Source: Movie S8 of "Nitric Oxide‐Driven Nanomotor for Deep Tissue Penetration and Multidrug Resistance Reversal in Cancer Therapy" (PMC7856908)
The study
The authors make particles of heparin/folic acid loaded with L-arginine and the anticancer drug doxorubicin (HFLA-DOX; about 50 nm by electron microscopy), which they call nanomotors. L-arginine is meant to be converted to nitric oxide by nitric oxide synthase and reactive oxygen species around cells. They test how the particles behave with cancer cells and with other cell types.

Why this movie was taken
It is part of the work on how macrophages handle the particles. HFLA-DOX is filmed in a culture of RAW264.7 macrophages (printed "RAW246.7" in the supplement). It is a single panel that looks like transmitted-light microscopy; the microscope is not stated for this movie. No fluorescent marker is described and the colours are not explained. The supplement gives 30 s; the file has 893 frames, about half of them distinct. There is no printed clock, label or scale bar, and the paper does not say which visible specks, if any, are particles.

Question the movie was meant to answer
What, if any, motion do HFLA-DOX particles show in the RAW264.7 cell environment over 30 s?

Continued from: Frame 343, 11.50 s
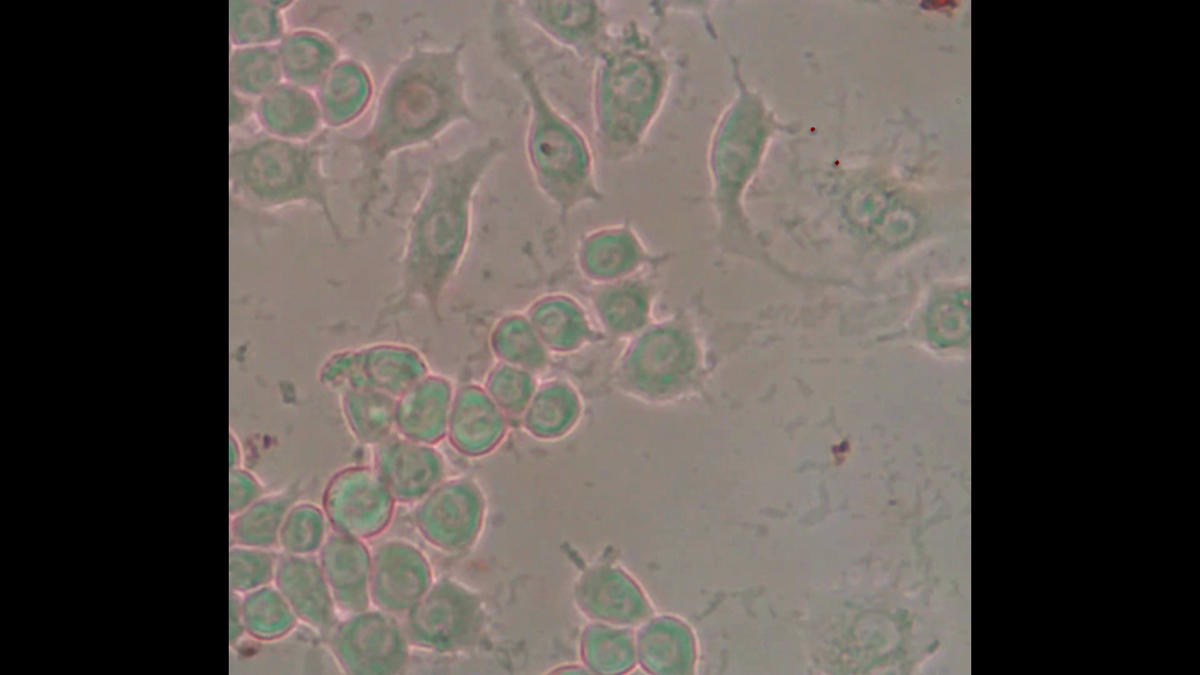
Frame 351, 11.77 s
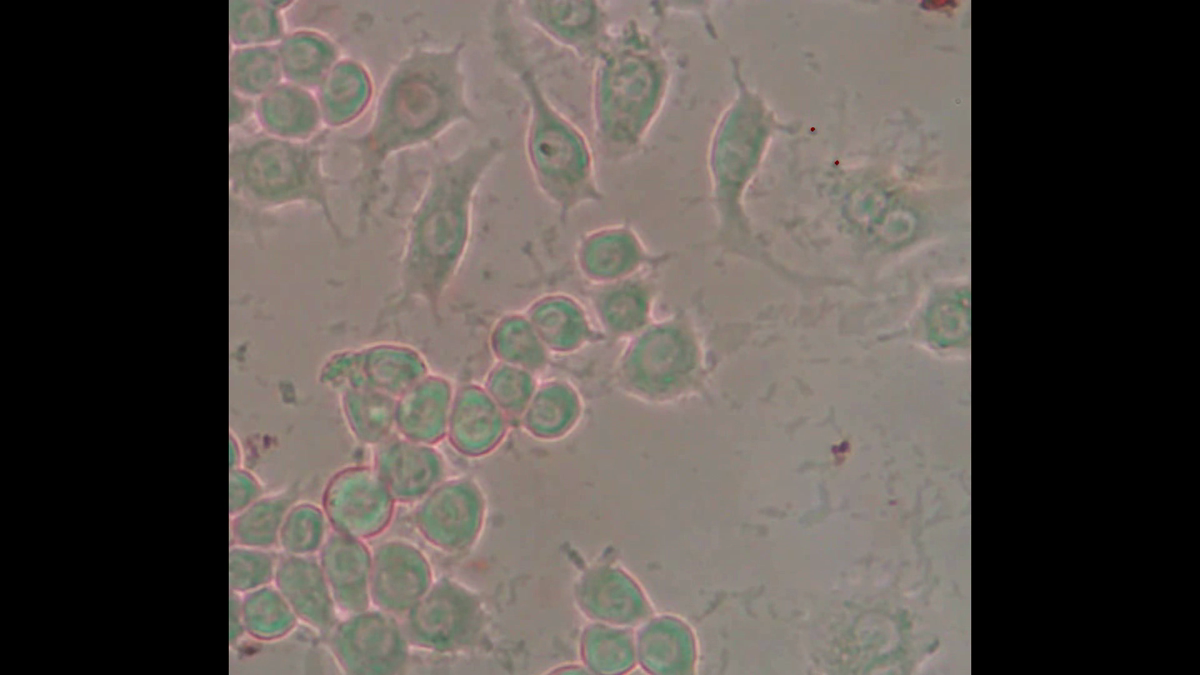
The macrophages do not visibly change over this quarter-second, too short for most actin-driven protrusion or engulfment to show. The spread cell keeps its fringed edge, and at the small lower cluster, one cell keeps two short, dark projections at the same angle and length. These look about 1 to 2 µm thick, judged from cell size, which is stout for single filopodia (typically a few tenths of a micrometre). They may be bundled or retracting processes, or material stuck to the cell surface; their stillness cannot separate these.

The two-lobed clump in the cell-free area also keeps its place. Its slight change in tint and outline is no larger than compression flicker, so it is not evidence of turning or a reaction. A free body this size would typically diffuse only a few tenths of a micrometre in this time, so the interval adds little to the tether argument. No directed motion of visible material appears.

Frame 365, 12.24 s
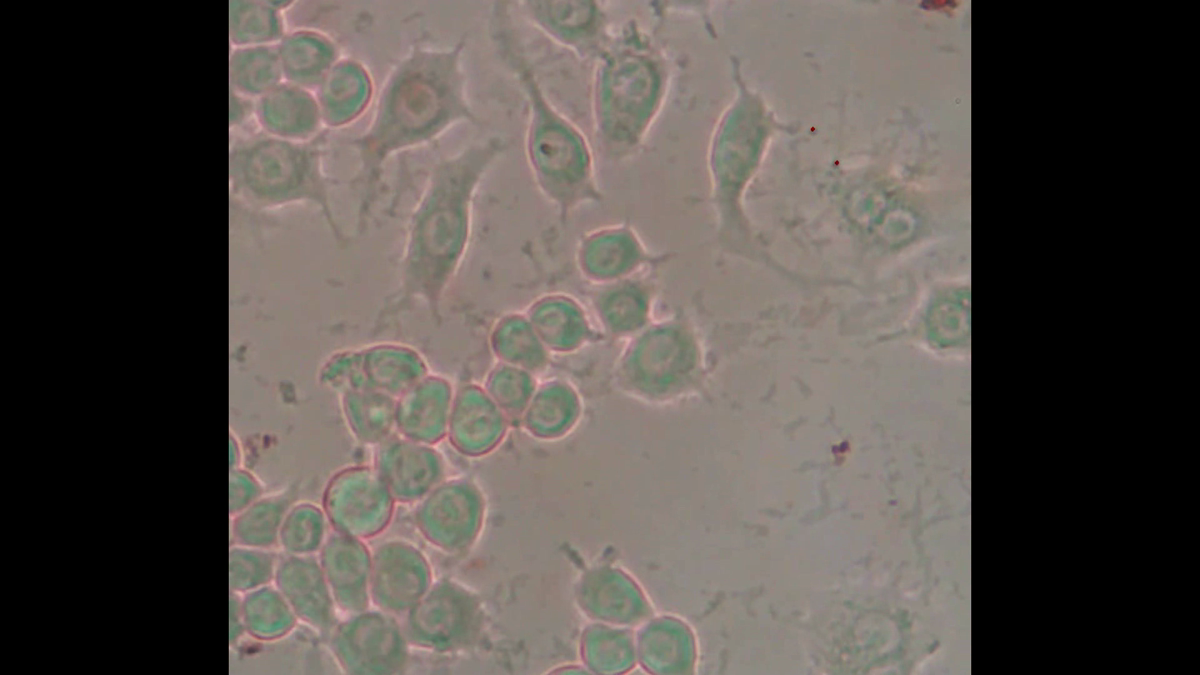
The macrophages hold their form over this half second. The flat cell beside the two fixed specks contains two round, rimmed profiles that neither move nor shrink. They could be paired nuclei, from incomplete division, fusion or two overlapping cells, or large fluid-filled vacuoles. In other work, macropinosomes, the vesicles macrophages form when they gulp fluid, mature and shrink over minutes, so this stillness cannot tell these apart.

In the cell-free area, the smaller speck near the two-lobed clump gains contrast and changes tint by 12.07 s without changing position. The clump's lobes become slightly crisper at the same time. A shared change without displacement is more likely video re-encoding or a small focus shift than a chemical reaction, and it makes my earlier idea that the speck had moved in depth less secure. Neither object travels, so there is still no visible sign of propulsion.

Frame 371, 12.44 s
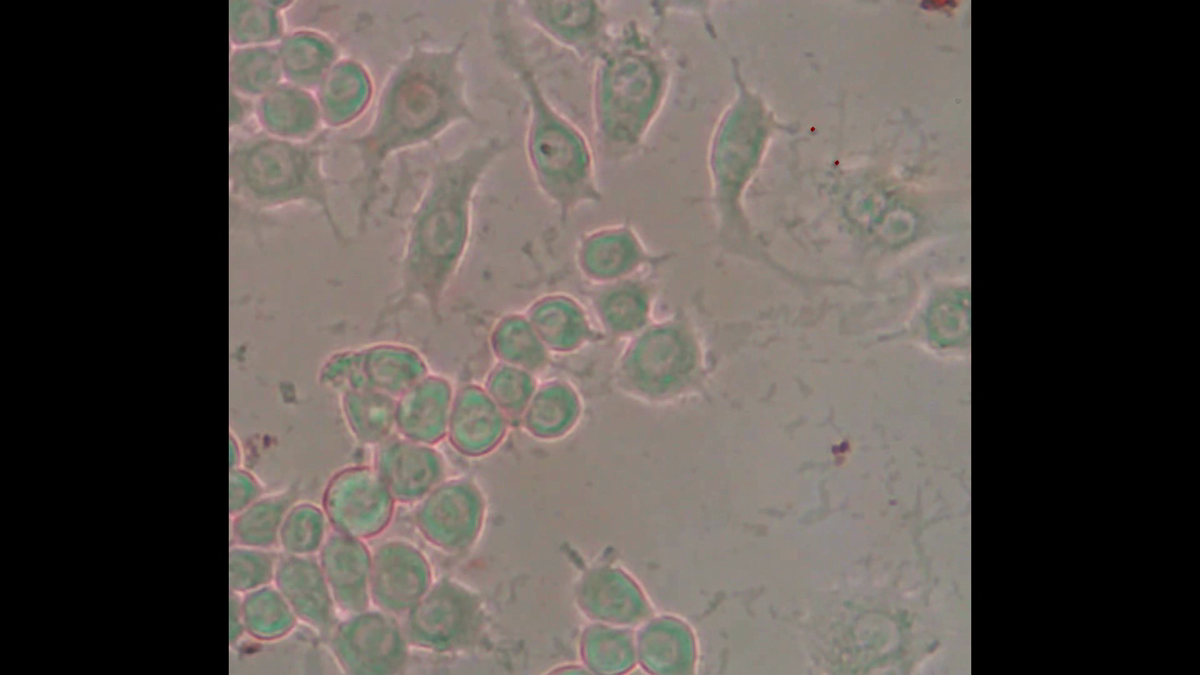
The macrophages do not visibly change over these 0.2 s, as expected when actin-driven protrusion moves an edge well under a micrometre in that time. The spread cell beside the central cluster keeps its fringed margin, and a small dark body touching that margin stays put, neither drawn inward nor swept along the edge. It could be bound to the membrane or simply resting beside it, and the interval is too short to tell. The lower cluster's cell also holds its two projections at the same angle.

In the cell-free area, the smaller speck near the two-lobed clump loses the tint and contrast it had just gained, again without moving, while the clump keeps its shape. A reversal this quick supports re-encoding or a small focus change over a lasting chemical reaction. No visible material travels, so this interval adds no evidence for nitric oxide propulsion and leaves unresolved single particles untested.

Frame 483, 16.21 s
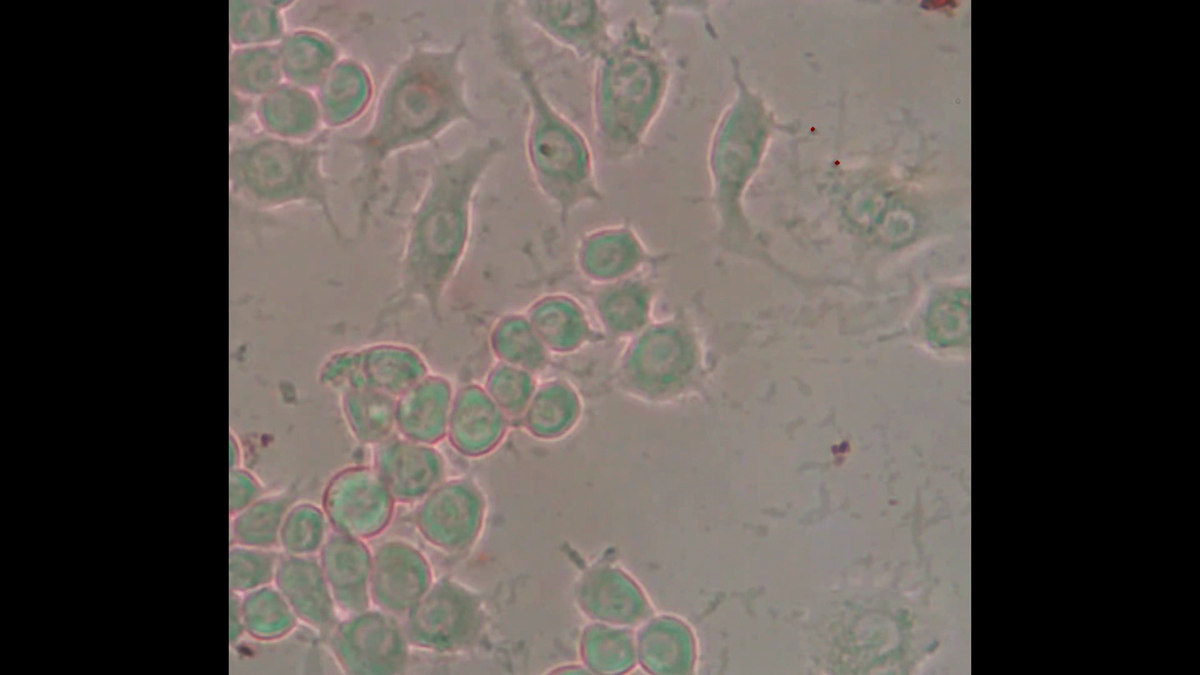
The current now clearly separates held material from loose material around the macrophages. Over these 3.8 s most blurred bodies move by 2 to 5 µm toward the emptier side of the culture, and the one over the many-cornered spread cell crosses from its nucleus toward its far side while the cell stays still. The dark body against the large lower cluster follows more slowly, by roughly 1 to 2 µm along the margin, mostly from about 14 s, so flow may be nudging it along the cells.

The small dark body at the fringed margin stays in contact, when a free micrometre-sized particle would wander about 2 to 3 µm; that favours binding to the membrane or the dish but does not show uptake.

In the lower trio, the macrophage's thinner projection leans a further 15 degrees toward the cell edge and darkens. The dark body beside the spindle cell's nucleus shifts by about 0.2 µm, too slowly for motor-driven transport. The tracked specks and the two-lobed clump keep their places, as attached objects would.

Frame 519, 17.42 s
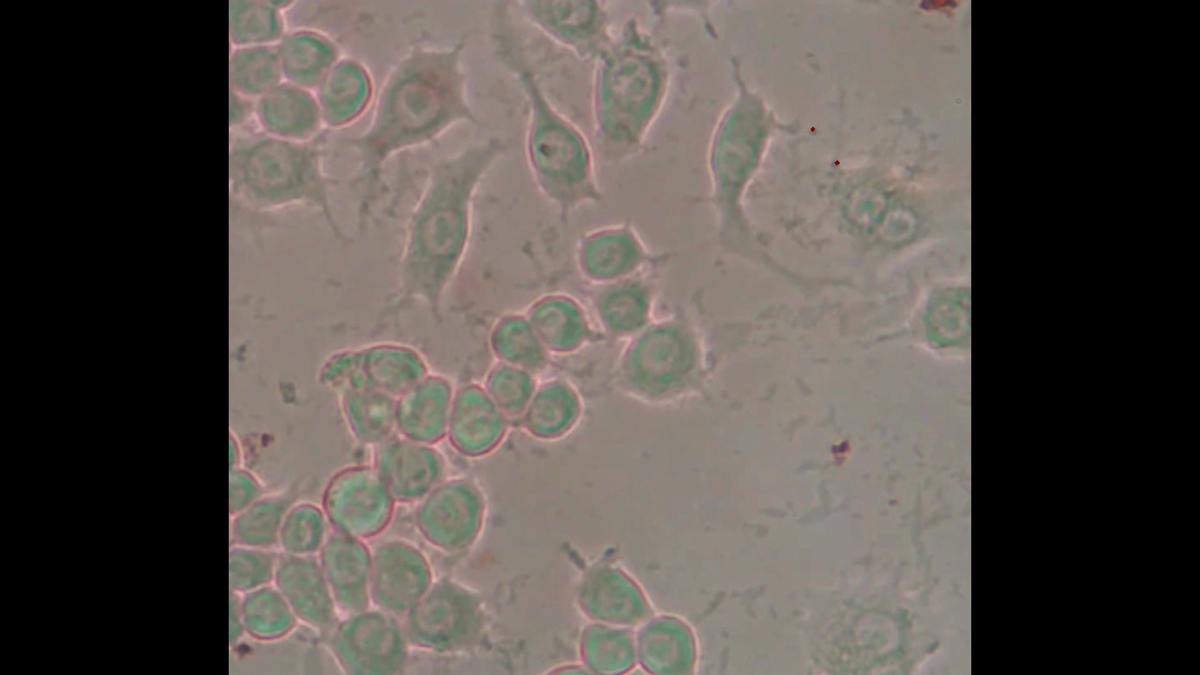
The macrophages show little change over these 1.2 s, while loose material keeps drifting above them. The blurred bodies shift by roughly 0.5 to 2 µm, still toward the emptier side of the culture. The spread cell keeps the small dark body at its fringed margin, without a cup or ruffle, and the two-lobed clump holds its position and orientation. The body against the large lower cluster shifts by no more than about half a micrometre.

The smaller speck near the clump changes tint several times without moving, which makes a chemical reaction there still less likely than re-encoding.

The location of the chemistry may matter. In other work, inducible nitric oxide synthase works inside macrophages, so particles outside would depend mainly on oxidants or enzyme released near the cells. Nitric oxide also spreads rapidly in water, so a steep gradient around a micrometre-sized aggregate would be hard to sustain. The movie measures none of this; it shows held material that stays and loose material that drifts with its neighbours.

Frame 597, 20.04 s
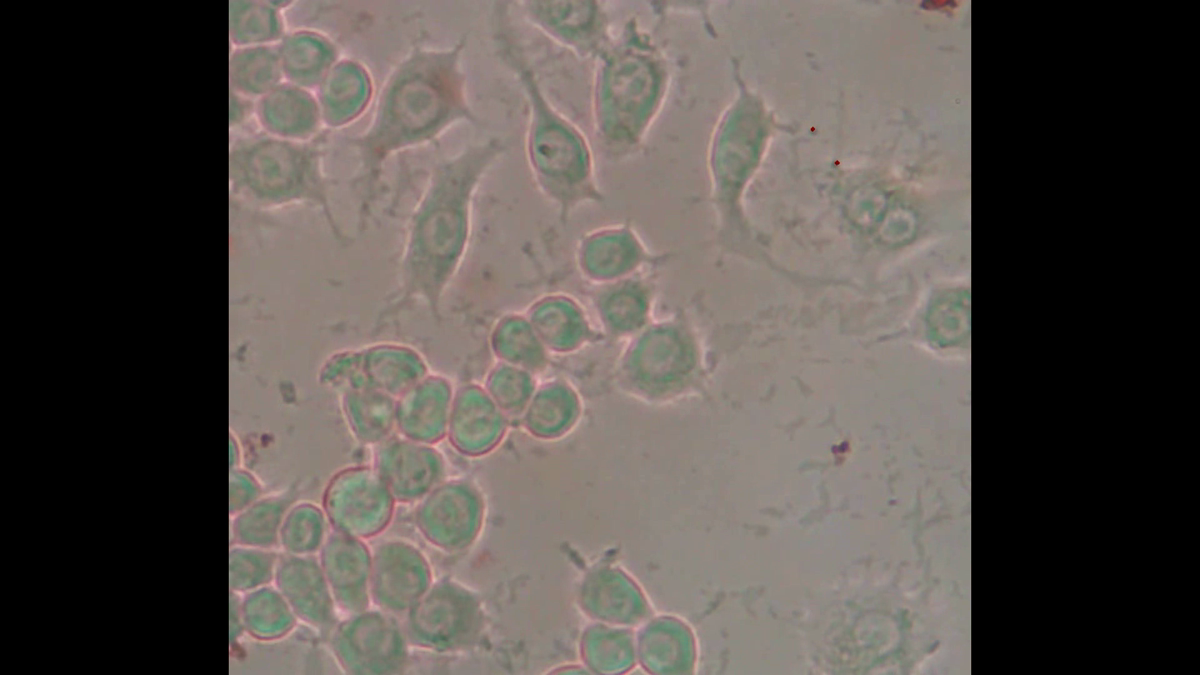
Out-of-focus material is drifting over one of the macrophages. A diffuse patch above the many-cornered spread cell, near the upper cluster, shifts by about 2 to 3 µm toward the cell's far edge, while the nucleus and outline stay still. A vesicle carried on microtubules could cover that distance, but the blur and the matching 1 to 3 µm shift of other patches in cell-free gaps favour bodies suspended in slowly moving liquid. Doxorubicin is coloured, but the patch's tint does not identify it as HFLA-DOX.

The current also brings in new material: a body appears at the crowded-side margin of the field, upstream of the drift. One dark body is an exception. Lodged against a rounded cell at the corner of the field, it has turned in place until now, and it begins to slide about 1 µm the opposite way, so forces near cells can differ from the general flow.

The body against the large lower cluster shifts by less than about 1 µm and becomes paler. The two-lobed clump and tracked specks stay in place, and no macrophage visibly engulfs this material.

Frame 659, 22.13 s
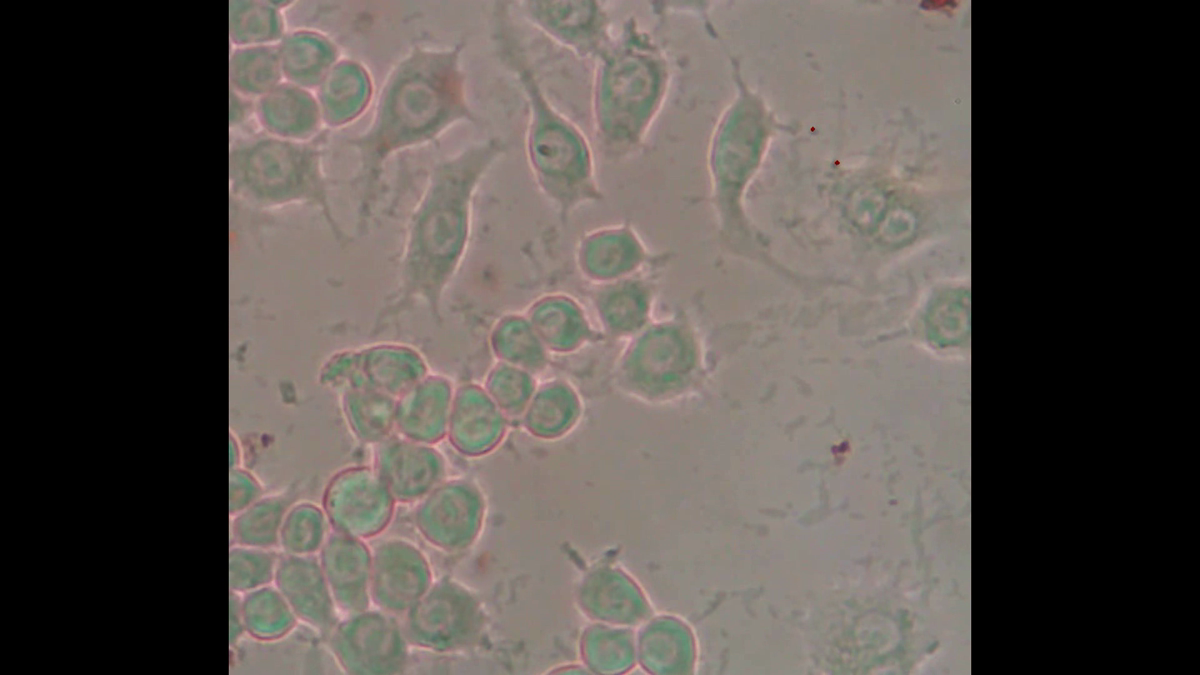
The diffuse patch over the many-cornered spread cell now slows at the cell's far edge, moving only about 0.7 µm in 2 s, while most other blurred bodies travel 1.5 to 2.5 µm in the same direction. The slowing is therefore local, and the patch may be brushing the cell or sinking toward the dish, where flow is weaker. Blurred patches also cross cell-free gaps, where no visible cell body could enclose them, which favours suspended material over vesicles carried inside cells; their composition remains unknown.

The dark body at the corner of the field leaves its rounded cell. It slides about 2 to 3 µm against the general drift and is almost out of view by 22.1 s, exposing a short dark process or residue on the cell. A local eddy or a release from the membrane could explain this, and the frames cannot tell which.

The two-lobed clump and tracked specks stay fixed, and the small dark body remains at the fringed margin, with no cup or ruffle. Nitric oxide production and single particles remain untested.

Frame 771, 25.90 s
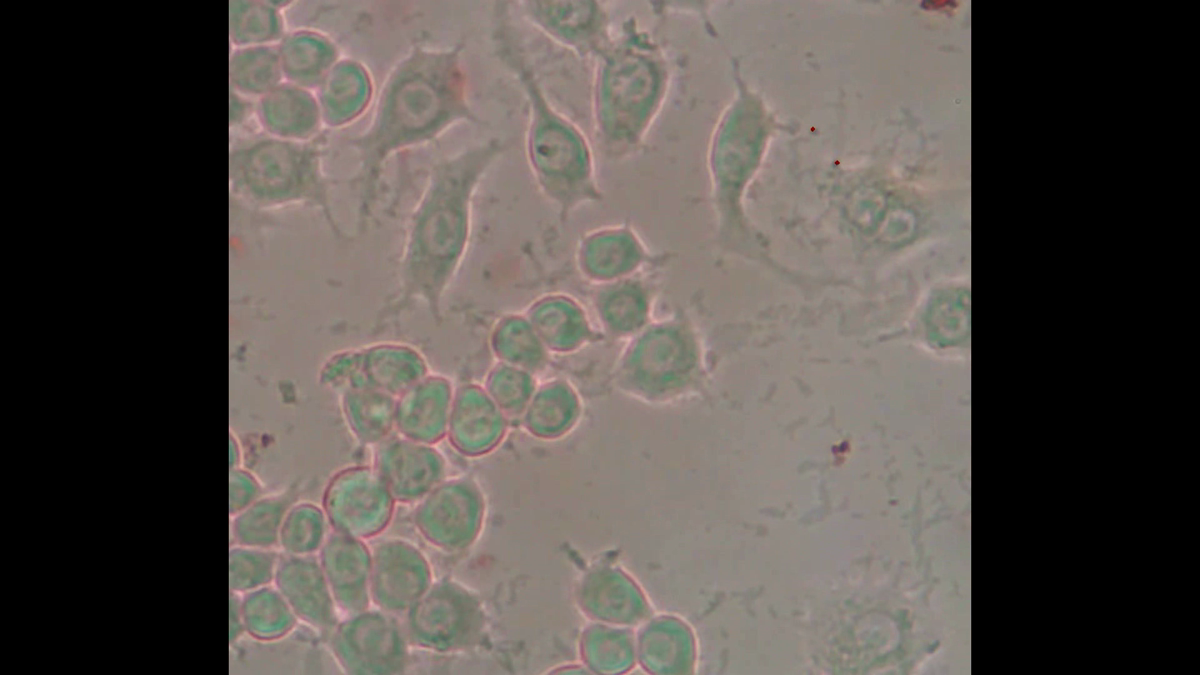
Suspended material drifts on among macrophages that mostly show no visible response. In the cell-free gap beside the central cluster, a diffuse patch moves roughly 4 to 5 µm away from the neighbouring elongated cell over these 3.8 s, about twice what diffusion would typically give, and a large patch passing the upper cluster covers a similar distance in the same direction. The gap patch changes contrast as it goes, as a body moving up and down through the focal plane would. The shared direction points to flow rather than propulsion.

The patch at the edge of the many-cornered cell advances about 2 µm and becomes smaller and sharper, probably as it comes closer to focus. The edge forms no visible cup, so uptake is not shown.

The body beside the large lower cluster barely shifts, as if held by the cells. The dark body beside the spindle cell's nucleus has moved by no more than about 0.2 µm. The two-lobed clump and tracked specks hold their places. Nitric oxide and single particles remain unobserved.

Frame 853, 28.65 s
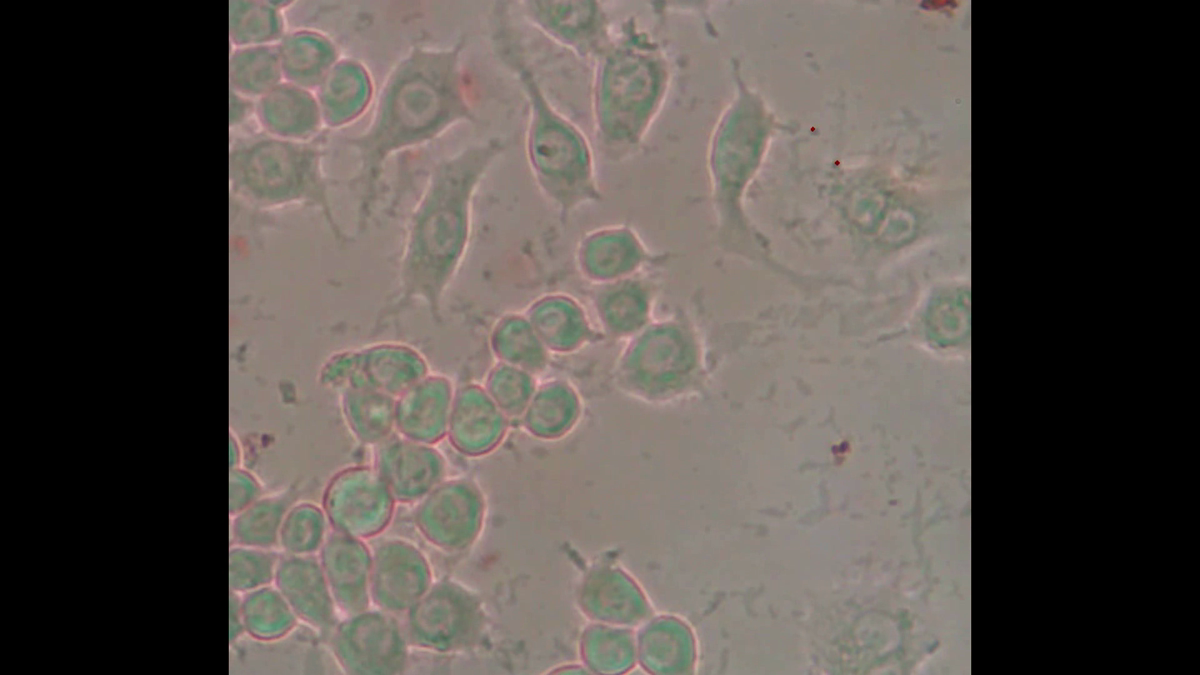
The weak current still carries suspended material past the macrophages. Over these 2.75 s, the diffuse patches beside the many-cornered cell, in the gap by the central cluster and passing the upper cluster all shift by about 2 to 3 µm toward the emptier side of the culture. Brownian motion could produce each distance, but this agreement in direction has now held for many seconds and across separate bodies, so independent diffusion or self-propulsion is an unlikely cause.

The patch by the many-cornered cell slides outward beyond its edge, which makes firm membrane capture less likely.

The macrophages hold their outlines with no phagocytic cup, though small surface changes continue. A dark knob on the trailing process of the spindle cell nearest the tracked specks grows darker, perhaps a local ruffle or material caught there, and the spread cell with the merged fingers has pushed a side arm outward by roughly a micrometre. The two-lobed clump stays tethered. Nitric oxide propulsion is not shown, and single particles remain unresolved.

